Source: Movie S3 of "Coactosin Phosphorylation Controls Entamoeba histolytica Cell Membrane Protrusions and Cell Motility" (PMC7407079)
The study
The authors compare protein phosphorylation in amoeba lines, pick out serine 147 of EhCoactosin, and test what its phosphorylation does by overexpressing HA-tagged variants from a tetracycline-inducible promoter in HM-1:IMSS trophozoites.

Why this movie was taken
It is part of the motility assay in Matrigel, a 3D model of mammalian extracellular matrix. E. coli DH5α was mixed in to prolong amoeba survival; the assay measures nondirectional movement. Four pairs of panels each show one representative trophozoite: empty vector (top left), Coac-WT, wild type (top right), Coac-A, S147A, nonphosphorylatable (bottom left), and Coac-D, S147D, phosphomimetic (bottom right). In each pair, the left is transmitted light (20x, no fluorescent marker) and the right, on black, is the same cell's manually drawn track (white, ImageJ). Images were taken every 2 min for 2 h, with a clock in each panel; playback is 3 frames per s. Scale bars 100 µm; panel magnifications differ slightly.

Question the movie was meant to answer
How does each trophozoite move within the matrix over 2 h, and does the path or range of movement differ between the lines?

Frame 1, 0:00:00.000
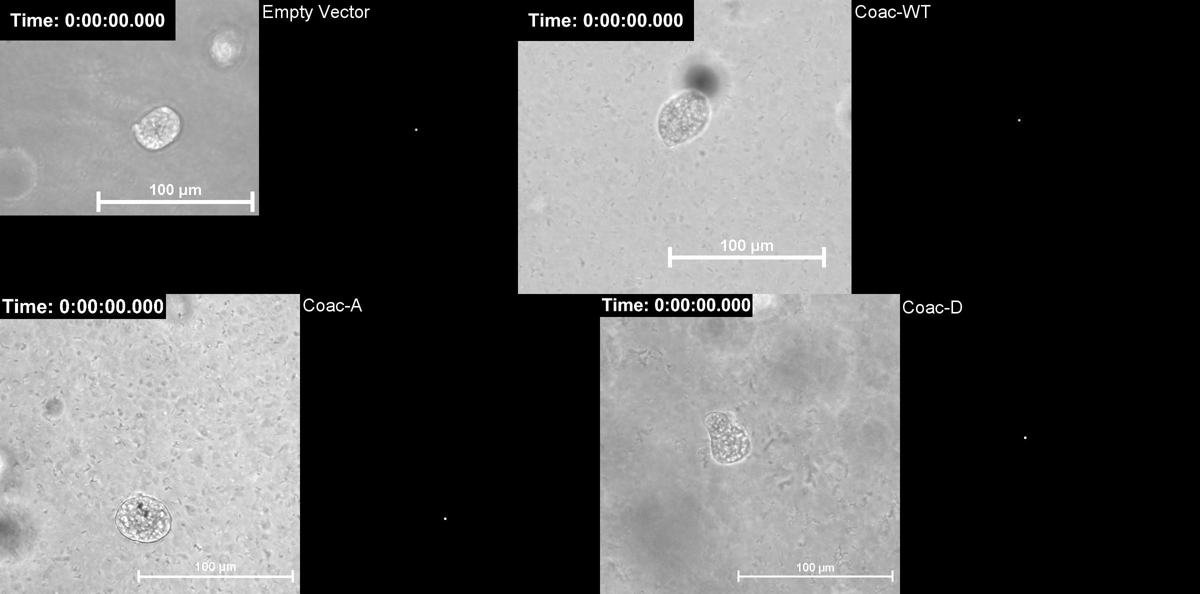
Four *Entamoeba histolytica* trophozoites sit in Matrigel, a soft stand-in for the tissue matrix this parasite invades. In other work, trophozoites crawl by contracting an actomyosin cortex. Internal pressure pushes out blebs or pseudopods, and actin reassembles beneath the new membrane while the rear retracts. This requires filaments to be built and dismantled continually. EhCoactosin, of the ADF/cofilin family, binds F-actin and has been reported to stabilise it, so its phosphorylation at serine 147 could tune that turnover. The experiment adds wild-type, S147A or S147D protein, probably on top of the endogenous pool, and asks whether movement changes against empty vector.

At time zero each track is a single point, so no movement can be judged yet. The cells are intact, about 30 to 40 µm across, with the granular, vacuole-filled cytoplasm typical of feeding trophozoites. The Coac-A cell is nearly round and holds dark inclusions, possibly ingested material. The vector and Coac-WT cells are slightly elongated, with a small corner or point at one end. The Coac-D cell has a lobe set off by a shallow waist, probably a protrusion, though one frame cannot show whether it is extending or retracting. Small rods around the cells, clearest near Coac-A, are probably the added E. coli.

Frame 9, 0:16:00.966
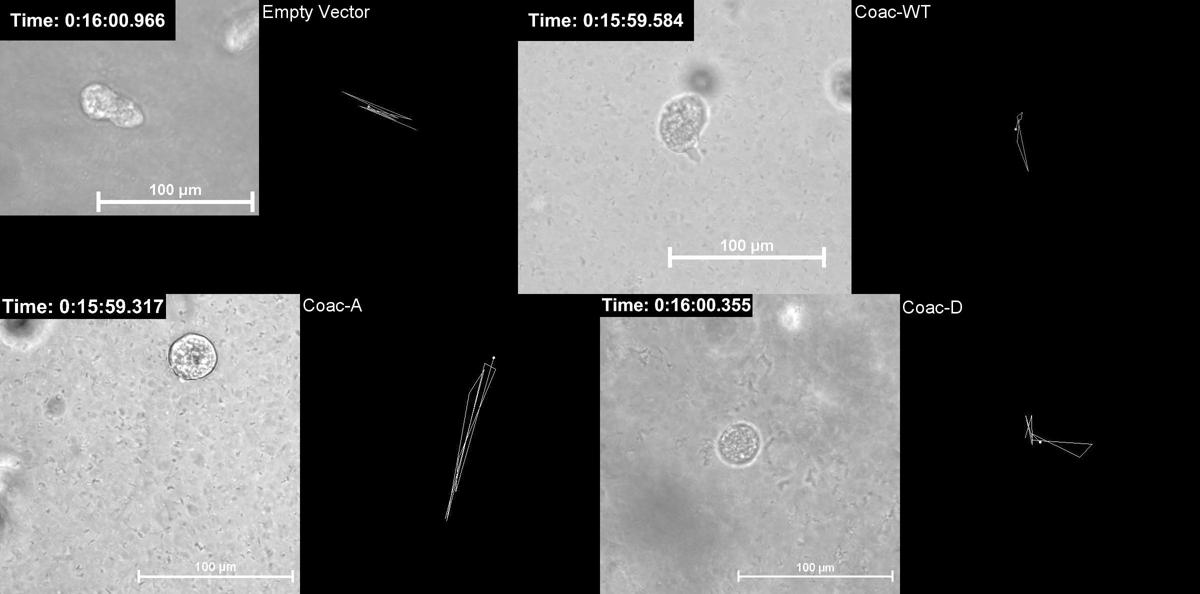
The trophozoites are reversing polarity rather than exploring, so path length builds up with little net displacement. Coac-A shuttles about 100 µm along nearly one line, and some crossings take no more than 2 min, at least 50 µm/min. On its first crossing a tapered tail pointed back toward the start, consistent with a contracting uroid behind a pressure-driven front. The vector cell also runs to and fro, over roughly 55 µm. Coac-WT leaves as a waisted cell at 2 min, is round about 35 µm away at 4 min and is back by 6 min; it then barely shifts for 10 min, until a narrow protrusion extends at 16 min. Such retracing suggests the gel confines each cell. While Coac-WT is away a faint rounded outline marks the place it left, possibly the wall of a cavity in the gel.

Coac-A's dumbbell shape at 14 min was not division: it is one rounded cell again 2 min later, so it was probably squeezing through a constriction or redirecting cytoplasm. Coac-D jittered locally, then made a roughly 40 µm excursion and returned, its original lobe gone. With one cell per line, these differences cannot yet be assigned to serine 147.

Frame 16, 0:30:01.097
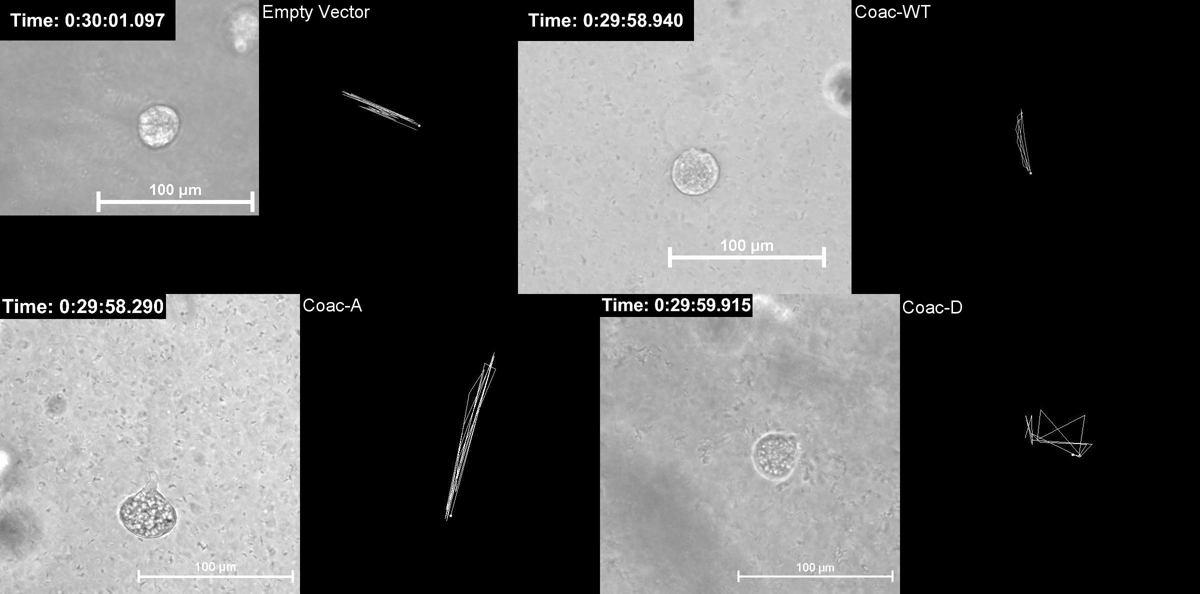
The trophozoites keep rebuilding front and rear along old routes. Coac-A shows it best. Mid-crossing it elongates, with a granule-free cap leading and a narrow, knobbed tail trailing, then it rounds up at each turning point. The cap fits a bleb inflated by pressure from a contracting rear, since granules are excluded at first. Between 28 and 30 min it covers nearly 110 µm, and its tail still points back the way it came. With 2 min sampling, reversals can be missed, so the speeds are minimums.

The vector cell still shuttles on its line. Coac-WT again visits the spot it reached at 4 min, about 40 µm away, and rests there from 18 to 22 min. It then puts out a lobe toward its old place, straddles both places as a dumbbell at 24 min and is round at the old one by 26 min, so this dumbbell was a cell squeezing through. The rounded outline it leaves behind reappears each time, and a faint seam runs along Coac-A's route; both may be deformed gel, which would support confinement.

Coac-D differs: its track has opened into a fan of crossing segments, but still within about 45 µm. Its faintness at 26 min suggests movement in depth, which a flat track misses.

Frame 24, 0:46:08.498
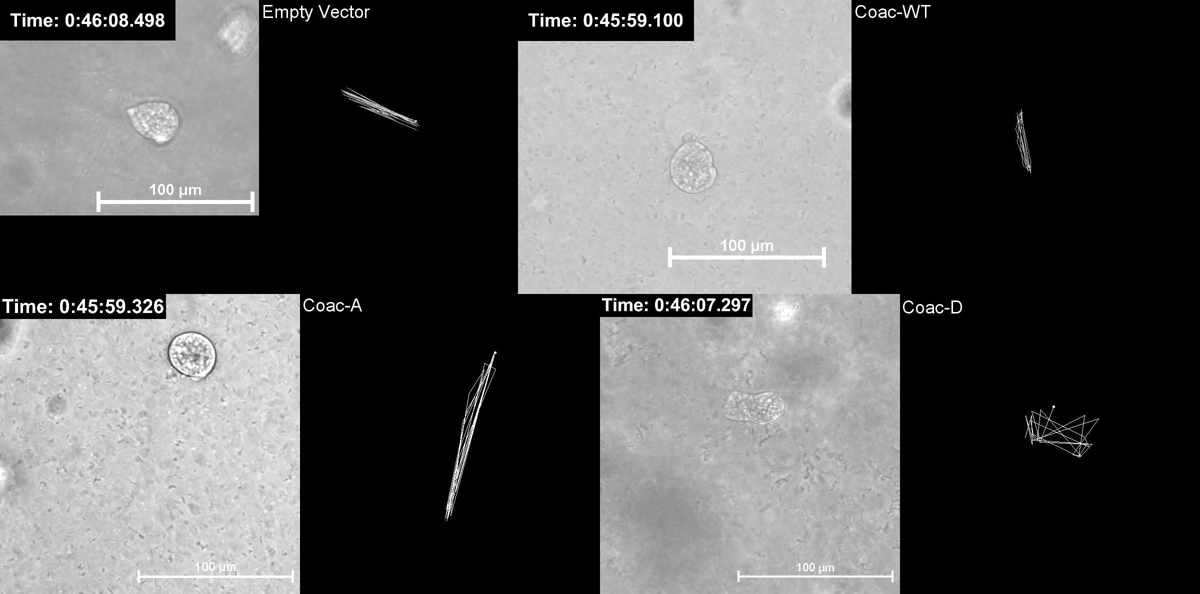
The trophozoites remain motile but win almost no new territory: over 16 minutes their tracks thicken rather than lengthen. Coac-A reverses twice within a few minutes. At 40 min its granular body is rounded at one end of the route while a smooth, clear lobe on a neck points back along it. By 42 min the cell is at the opposite end, and by 44 min it is mid-route again, heading back with a clear cap in front and a knobbed tail behind. The 40 min lobe sits on the pole that trailed on arrival and leads on departure, so it could be a swollen uroid or a new bleb where the old rear's cortex weakened; the 2 min interval cannot tell.

Vector does the same on a shorter line. At 44 and 46 min it arrives at opposite ends, each time with a narrow taper pointing back the way it came, which fits a uroid still being retracted. Coac-WT also keeps to its line, sometimes with a clear lobe or knob at one pole.

Coac-D still changes direction most freely, with irregular, lobed shapes, but it fills in the same patch. A wider pocket in the gel could explain this as well as phosphomimetic coactosin.

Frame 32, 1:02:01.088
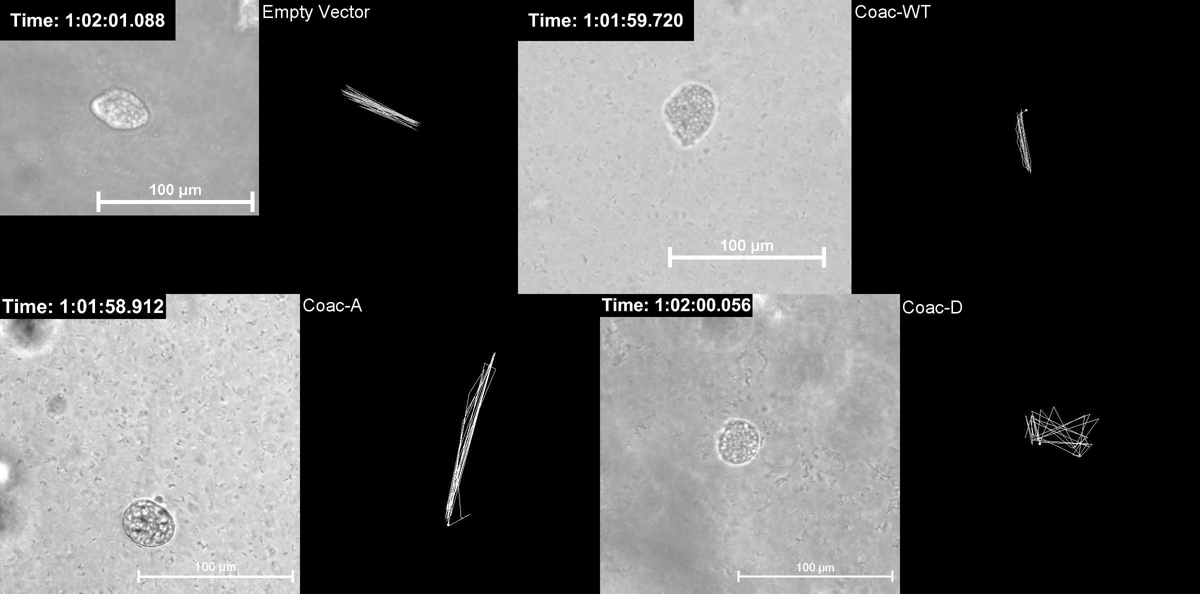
The trophozoites still cycle between building a front and retracting a rear within the same territory, but Coac-A shows that its route is not a strictly one-dimensional tube. Between 46 and 48 min it covers nearly 110 µm to the opposite end, arriving with a narrow tail pointing back. By 50 min most of its body has sidestepped and gone dark and haloed, while a small part at the old spot is still in focus; by 52 and 54 min the whole cell is out of focus, roughly 10 to 15 µm aside. It probably moved in depth, perhaps probing the gel. It then returns to the old route: at 56 min it is elongated behind a clear cap, and by 60 min a knobbed tail at the far end shows polarity has flipped. At 62 min a small knob remains on the rounded cell, probably a uroid remnant.

Coac-WT shows a front forming. It rests at one end from 54 to 58 min, and a clear knob grows from its previously smooth pole toward the place it vacated, where the cell itself is found at 60 min. Vector keeps shuttling. Coac-D alternates between round and lobed shapes within its patch. Motility persists in all four; this interval shows no common arrest to attribute to coactosin.

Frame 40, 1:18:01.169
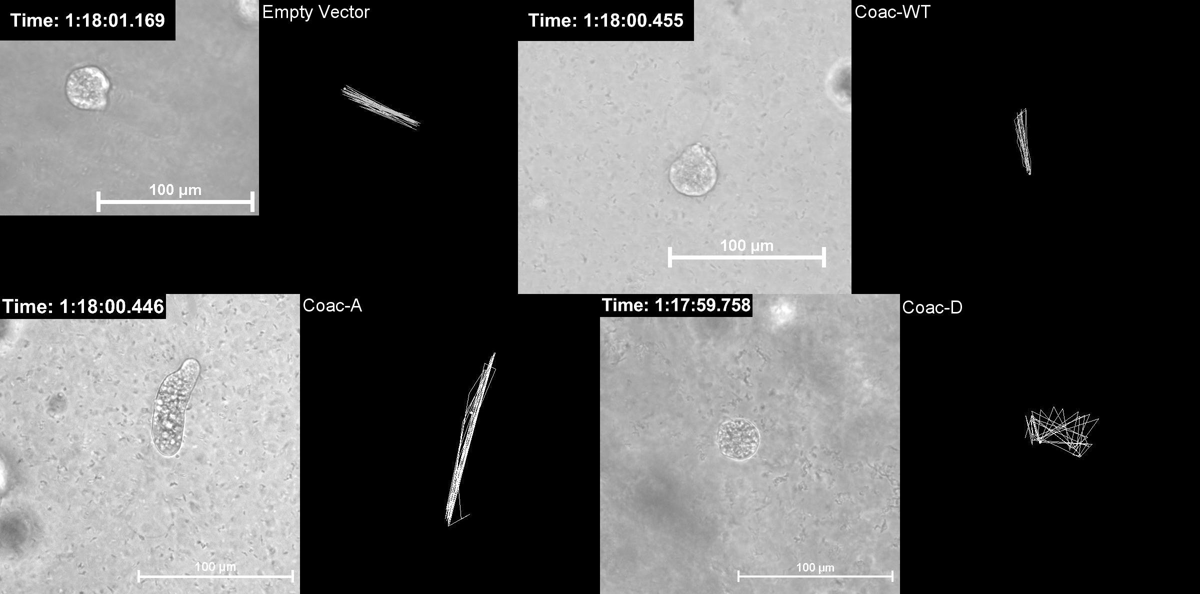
The trophozoites are still cycling polarity without widening their range, and Coac-A shows no sign of slowing. It covers roughly 105 µm between opposite ends from 62 to 64 min and again from 68 to 70 min, at least 50 µm/min. It arrives rounded, with a thin tail pointing back. At 66 and 72 min it travels with a clear finger behind it, and at 68 min a clear knob is left on that same rear pole, so granule-free cytoplasm can mark a contracting uroid as well as a front. The similar finger at 78 min is therefore probably a tail.

Coac-WT gives the clearest view of a new front. Resting at one end, it carries a small clear knob at 66 min, two small blebs at 68 min and a broad lobe filling with granules at 70 min, all on the side of the rounded outline it left in the gel; by 72 min it has moved in. It pushes out another clear lobe at 76 min and shifts that way by 78 min. Vector is caught elongated near mid-route from 62 to 70 min, either slowed or crossing in step with the sampling, and then resumes its line.

Coac-D is round within about 2 µm of the same spot at 62, 70 and 78 min, but has several lobes in between. Competing protrusions may weaken its single axis, though such exact returns also fit a confining pocket. S147A clearly has not blocked rapid motility in this cell.

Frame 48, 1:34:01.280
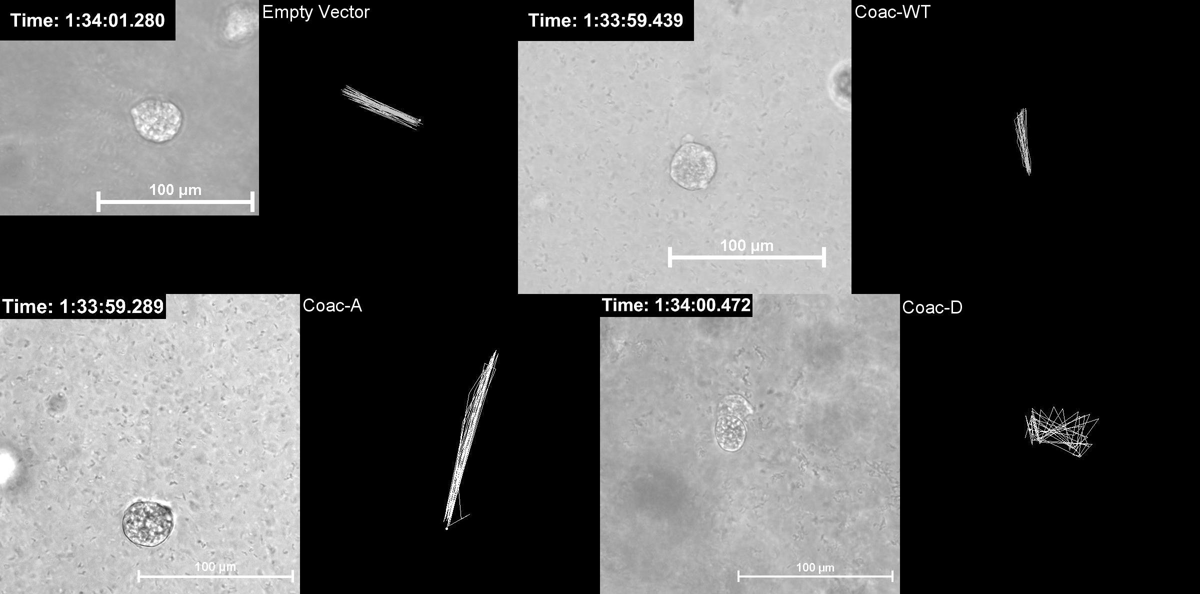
The trophozoites still reverse polarity and reuse the same ground, and Coac-A confirms which end was its rear. Its clear finger at 78 min was a trailing tail: by 80 min the cell is rounded at the opposite end of the route. The same sequence recurs from 92 to 94 min, with a broad lobe leading and a narrow finger behind. Smooth, granule-free cytoplasm therefore does not by itself mark a front; a contracting uroid can also exclude granules. Between 84 and 86 min Coac-A covers about 110 µm, at least 55 µm/min, so its motility is undiminished.

Vector and Coac-WT keep switching ends, Coac-WT becoming waisted at 88 min as it squeezes from one to the other. Coac-D alternates between round and irregular, lobed shapes, and is now elongated with a clear cap. Its track barely spreads, suggesting that active reshaping, not lack of motility, accompanies its limited range, whether set by phosphomimetic coactosin or by the gel.

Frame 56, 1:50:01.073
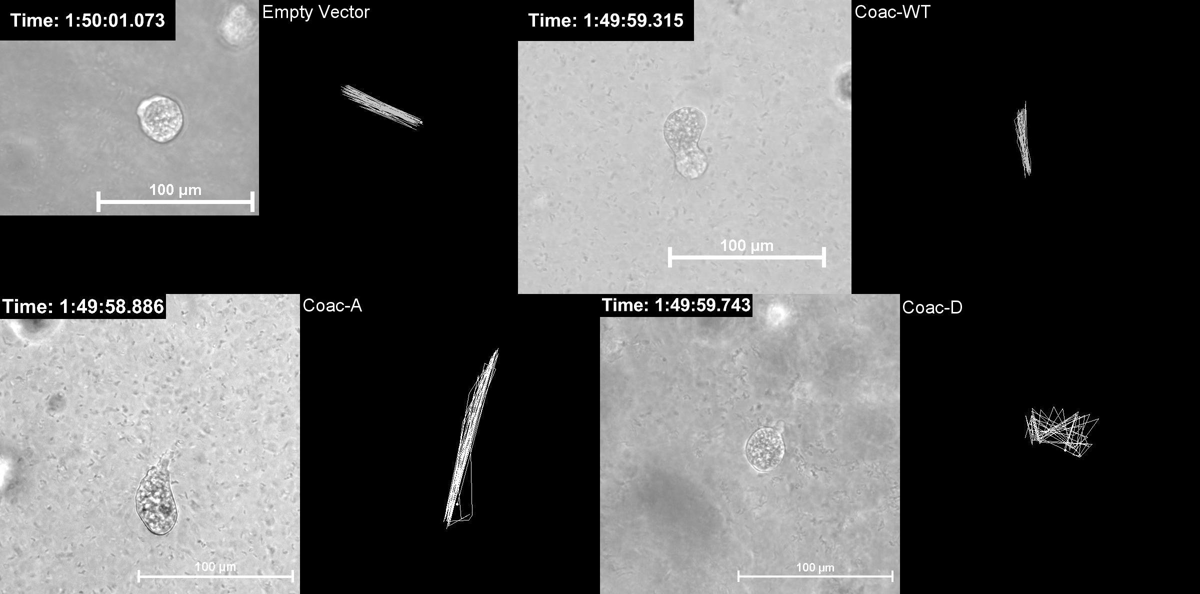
The trophozoites still shuttle, and Coac-A now gives better evidence that the matrix helps steer it. At 102 and 104 min it again leaves the same end of its route and turns dark and haloed, out of focus, where it sidestepped about 50 min earlier. Returning to within a few micrometres of that spot suggests a side pocket in depth, probably opened or widened by the earlier visit. By 106 min it is back on the old route, elongated behind a clear cap. The track draws a separate line between pocket and route, but that line only joins two positions 2 min apart, so the way it took is unknown.

Its motility is intact: from 108 to 110 min it covers about 100 µm, with a frayed, tapered tail pointing back, a contracting uroid.

Vector switches ends at almost every sample, about 55 µm each time. Its clear lobe at 108 min faces both the way it came and the route it takes by 110 min, so it could be a retracting rear or a new front. Coac-WT is dumbbell-shaped again along its line, with its neck close to where it narrowed at 24 and 96 min, which fits a fixed constriction in the gel; earlier dumbbells resolved without division. Coac-D keeps reshaping within its patch, now round with a short tail.

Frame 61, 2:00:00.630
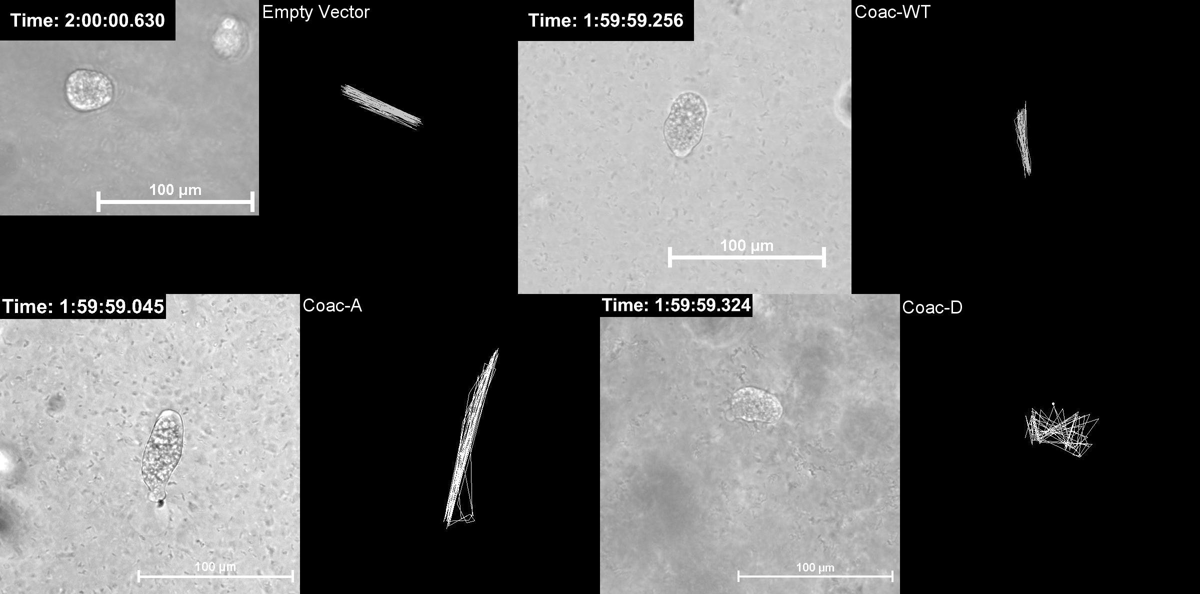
The trophozoites end the two hours still motile and rebuilding polarity. Coac-A turns into its side pocket for a third time: at 112 min part of its granular body is still in focus while the rest is dark and haloed, as expected of a cell moving in depth. It stays rounded there until at least 118 min, shifting only about 5 µm between samples, so reorientation can be slow. By 120 min it is back in its corridor, with a clear cap leading and a knobbed uroid carrying a dark particle, perhaps adherent or expelled material.

Vector is at opposite ends in successive frames, about 50 µm apart. Coac-WT's dumbbell resolved into one cell by 112 min, again excluding division, and it keeps shuttling. Coac-D rounds up and re-lobes, finishing at the edge of its patch, at a spot it had already reached at 46 min.

Coac-A ranged farthest, roughly 120 µm against 50 to 60 µm for the others. That fits S147A permitting wider movement, but gel confinement and one cell per line leave cause unproven.

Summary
The trophozoites move by repeatedly building a front and retracting a rear: a smooth cap or lobe leads, granular cytoplasm follows and a tapered uroid trails. This fits pressure-driven blebbing and actomyosin retraction, known from other work (PMC11302856); no actin is labelled here. All four cells stay motile for 2 h but mostly reuse ground claimed early. Coac-A, vector and Coac-WT each shuttle along nearly one line, about 120, 58 and 40 to 50 µm long, while Coac-D makes crossing moves within a patch just under 50 µm wide and keeps returning to the same stops. Coac-A often crosses about 100 µm between frames, at least 50 µm/min (84 to 86, 108 to 110 min). It leaves its corridor at about 50, 102 and 112 min, going out of focus and probably moving in depth, the last time for at least 6 min. Dumbbell shapes in Coac-A and Coac-WT resolve into single cells, so none was a completed division. The gel probably confines these paths.

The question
The movie answers partly. It shows clearly how these four cells move: active, repeatedly reversing, with little net displacement. Range and path differ. Coac-A's range is about twice that of the others, vector and Coac-WT retrace shorter lines, and Coac-D turns within a compact patch. Summed over the tracks, Coac-A travels at least 3.5 mm, vector 2.4 mm, Coac-D 1.4 mm and Coac-WT 1.0 mm, so total path also separates Coac-WT from vector, although their ranges are similar. These are minimums: vector changes ends at almost every sample, so its true path could be longer. The pattern of each track is already clear at 30 min. The movie cannot show that serine 147 causes the differences: each line has one chosen cell, gel confinement may differ, depth is lost and 2 min sampling misses reversals. On glass, waisted and lobed cells occur in all four lines (Movie S1), so such shapes are not special to one variant.

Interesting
First, Coac-WT shows a front forming in a resting cell: a clear knob or small blebs grow into a broad lobe toward the place it left, and the body follows (54 to 60 and 66 to 72 min). In Coac-A and vector a lobe at a turning point faces both origin and next path, and Coac-A's clear fingers at 66, 72 and 78 min were tails. The old rear may become the new front when its cortex weakens. I am confident of the reversals, less of the mechanism. Imaging actin, myosin II and membrane every few seconds would test it.

Second, the cells reuse places. Coac-A revisits its side pocket, Coac-D returns to one stop within about 4 µm, and Coac-WT leaves a faint rounded outline at the place it vacates and often narrows at the same point between its two ends. This suggests cavities and constrictions in the gel, found or opened by the cells. Confidence is moderate. Labelled matrix or embedded beads imaged in 3D, with and without cysteine protease inhibitors, would separate digestion, deformation and pre-existing gaps.

Third, Coac-A contains dark inclusions at time zero and carries a dark particle on its uroid at 120 min. The uroid might collect or expel material, but confidence is low: the particle could be debris picked up from outside. Labelled bacteria and a surface dye, followed continuously, would distinguish these.

